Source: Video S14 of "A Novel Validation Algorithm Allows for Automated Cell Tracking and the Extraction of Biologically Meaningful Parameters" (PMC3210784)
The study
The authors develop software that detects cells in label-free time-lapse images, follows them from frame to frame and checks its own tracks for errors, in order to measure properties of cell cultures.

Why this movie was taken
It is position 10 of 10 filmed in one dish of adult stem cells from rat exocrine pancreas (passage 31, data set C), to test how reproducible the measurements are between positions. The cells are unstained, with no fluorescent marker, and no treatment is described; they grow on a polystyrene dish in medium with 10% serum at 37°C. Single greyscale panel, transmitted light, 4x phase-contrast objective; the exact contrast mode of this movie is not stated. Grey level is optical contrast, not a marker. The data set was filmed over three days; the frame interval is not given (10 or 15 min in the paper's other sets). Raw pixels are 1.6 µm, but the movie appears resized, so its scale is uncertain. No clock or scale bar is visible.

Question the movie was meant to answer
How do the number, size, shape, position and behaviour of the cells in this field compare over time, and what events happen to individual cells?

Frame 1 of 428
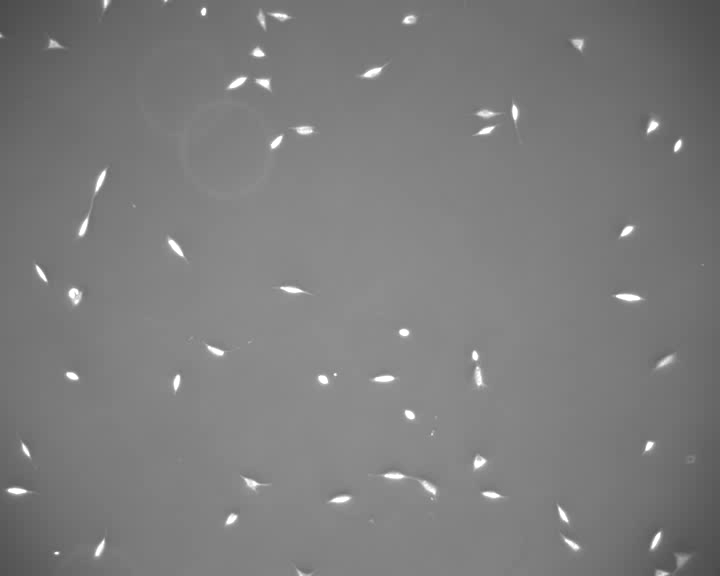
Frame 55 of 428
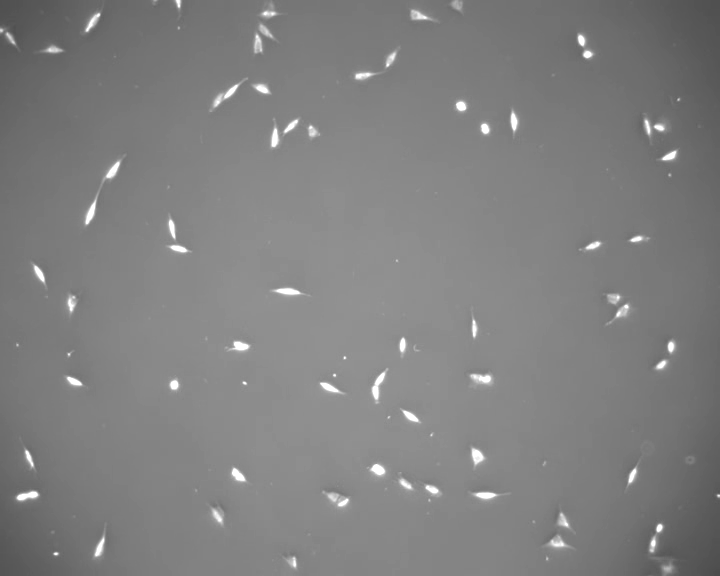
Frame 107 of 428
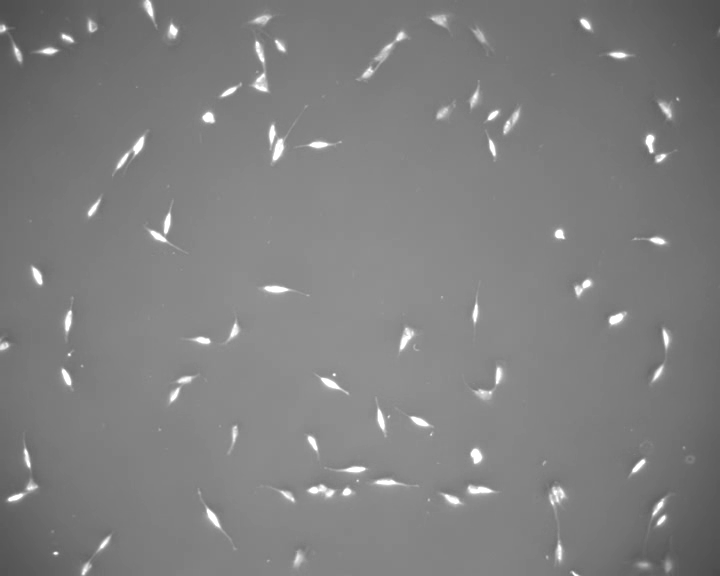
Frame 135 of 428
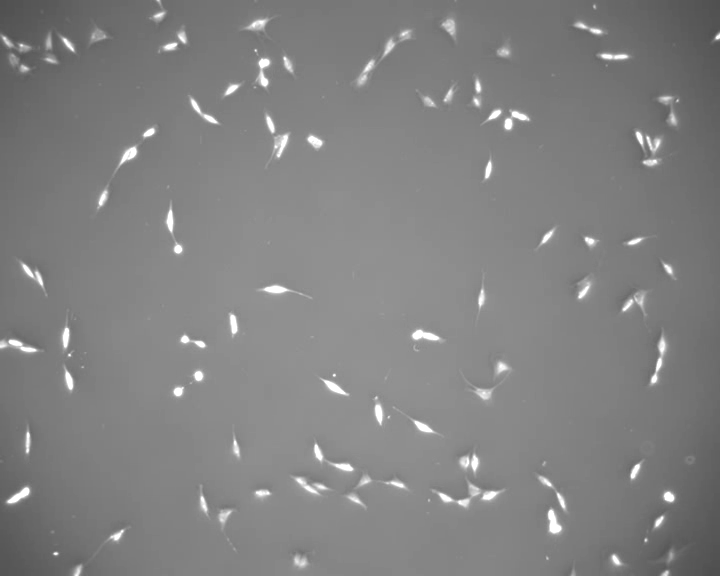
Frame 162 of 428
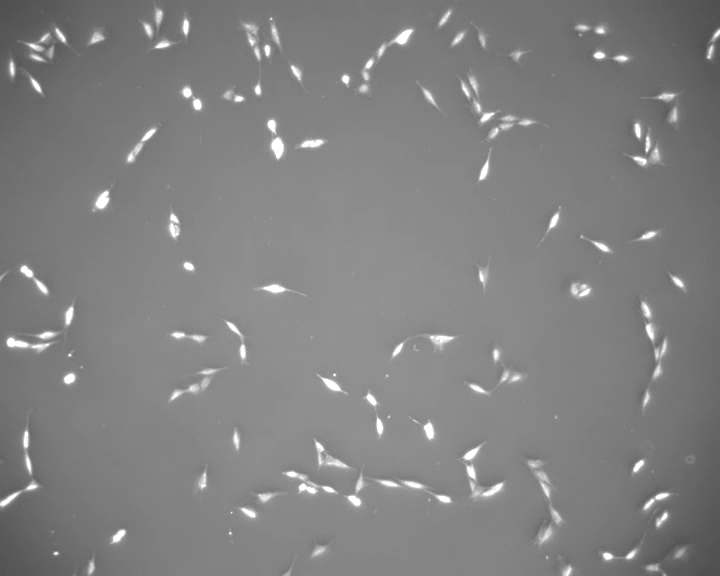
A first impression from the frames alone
One founder may never divide: it is spindle-shaped for about 200 frames, a ball for about 100, then respreads as an apparently single body. The frames show an undivided spindle at this spot from about 25 to 184, a persistent ball from about 200 to beyond 300, a long two-part body from about 318, and a body that seems to carry processes at 428. Positions in the sheets suggest it is the compact cell present at frame 1, so it may have failed to divide while the field grew about twentyfold. The notes start its story only at 200. Normal mitotic rounding here lasts a few frames. In other mammalian cells, mitosis held for many hours can end in slippage, leaving a tetraploid cell that respreads without dividing. Slippage after a very long first interphase is my inference. A damaged, loosely attached cell, or late division with a neighbour lying against it, also fits.

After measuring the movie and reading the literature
The long-lasting ball is probably two unspread daughters
A cell that seemed to stay round for about 18 hours without dividing probably began to split about half an hour after rounding up, and its two likely daughters stayed clumped together for most of a day; without a nuclear label the split cannot be proved.

What could not be tested comes first: there is no nuclear label and the compact body is saturated, so whether it holds one cell or two is inferred from outline, and crowding hides any later division.

The first reader saw an undivided founder that was a spindle for about 200 frames, a ball for about 100, and then one respread body, and suggested mitotic slippage. The track is real. A single body beside a fixed speck can be followed from frame 1; it does not round or divide before 200, and grows from 79 to 134 pixels as a spindle. At about 10 minutes per frame, inferred from Fig 13B, that is about 29 hours, a rare but already plotted lifetime.

The ball was probably misread. The cell is round only at 201-203; at 204 it is oblong, reaching an axial ratio of 1.71 at 207. In 63 other picked events elongation or splitting followed rounding by a median of 2 frames, mostly 1-3, and 62 of 63 did so within 17 frames; here it took 3. The body later reaches 2.1 times the round area and unfolds into two similar bodies, clearest at 384-388.

Several measurements speak against a completed split. The peak ratio is below the others' 10th percentile (1.82). The outline becomes nearly circular at 221-223 and area dips several times. A dying-looking cell in position 1 also reached a ratio of 1.54, so elongation alone is not proof, and the two lobes are one object at a lower cut-off and again after 392. Two joined sisters remain the best reading at about 68%; a regressed furrow is the main rival at about 20%; slippage is about 4%.

Similar compact pairs occur in 3 of 5 other positions opened (frames 56-247, 117-280 and 81-130), and once more in this field, near (318,144) from 121: five examples in six movies of one dish, none seen in two positions. The count is not exhaustive. It does not show that these cells cycle slowly: the position 2 pair formed at frame 56.

The nearest paper I opened, PMC5823655, shows that fibroblasts denied adhesion stay joined late in cytokinesis until traction separates them. What is left as new is only that such pairs seem to occur unprompted and last 8-32 hours; poor adhesion as the cause is untested. The finding is mainly a caution for tracking: two sisters may pass for one round cell. Fig S1 could not be opened.

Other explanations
1. Furrow begins at 204 then regresses, leaving one binucleate cell: about 20%. For: low peak ratio, near-circular at 221-223, no full separation. Against: two similar bodies at 384-388, though a lobed single cell could look so.
2. Slippage after long mitotic arrest (first reader): about 4%. For: compact for about 107 frames. Against: oblong after 3 round frames; short protrusions at 254-255 and 297-298; area doubles; no drug described. Not excluded without a DNA label.
3. Damaged or loosely attached single cell: about 5%. For: bright, unspread; dying-looking cells can elongate to 1.54. Against: that cell blebs at 92-97, stays about 66-79 px and vanishes; the target grows, unfolds and persists.
4. Second body is a neighbour, or division happened near 308: about 3%. Against: lower body forms inside the outline at 308-324 with the neighbour separate; no round-then-split sequence near 308.
Artefacts: speck fixed, no duplicate frames, large frame-to-frame jumps only after 370. Saturation is real and limiting.

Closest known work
Nearest: PMC5823655 (opened, selected passages): human fibroblasts denied adhesion halt late in cytokinesis as joined pairs, mostly without regression, and separate by traction after replating. Same: joined, unspread daughters. Differs: imposed suspension for hours. Left as new: only that such pairs seem to arise spontaneously in an untreated adherent dish and last about 8-32 h (5 examples), with poor adhesion untested.
PMC3210784 (source, opened in part): same cells, normal mitosis pattern and broad life times; no compact pairs in what I read.
PMC7614879 (opened, selected passages): retraction fibres and adhesion guide daughter respreading; Ras makes it faster, the opposite direction.
PMC8703172 (opened, selected passages): spontaneous quiescence in untreated culture, with a reporter; relevant only if these pairs have stopped cycling, which is untested.
PMC3006339 (not opened; search abstract): slippage or death in drug-held mitosis.

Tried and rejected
Slippage is disfavoured, not excluded. A link between slow first interphase and compact pairs was dropped: the central founder near (285,340) is a spindle until 289, rounds at 290 and splits near 296, and the position 2 pair rounds as early as frame 56. The first crop for the central founder missed it. The round body at (78,289) from 226 is small (74 px) and did not elongate within 17 frames, so it was not counted as a pair. Long balls in position 5 (frame 58) and position 3 (56, 102) were not counted: no mitosis-like start. The ball detector does not find the (318,144) pair because that pair is elongated, so its list undercounts pairs. Component counts alone were unreliable because of holes and neighbours.

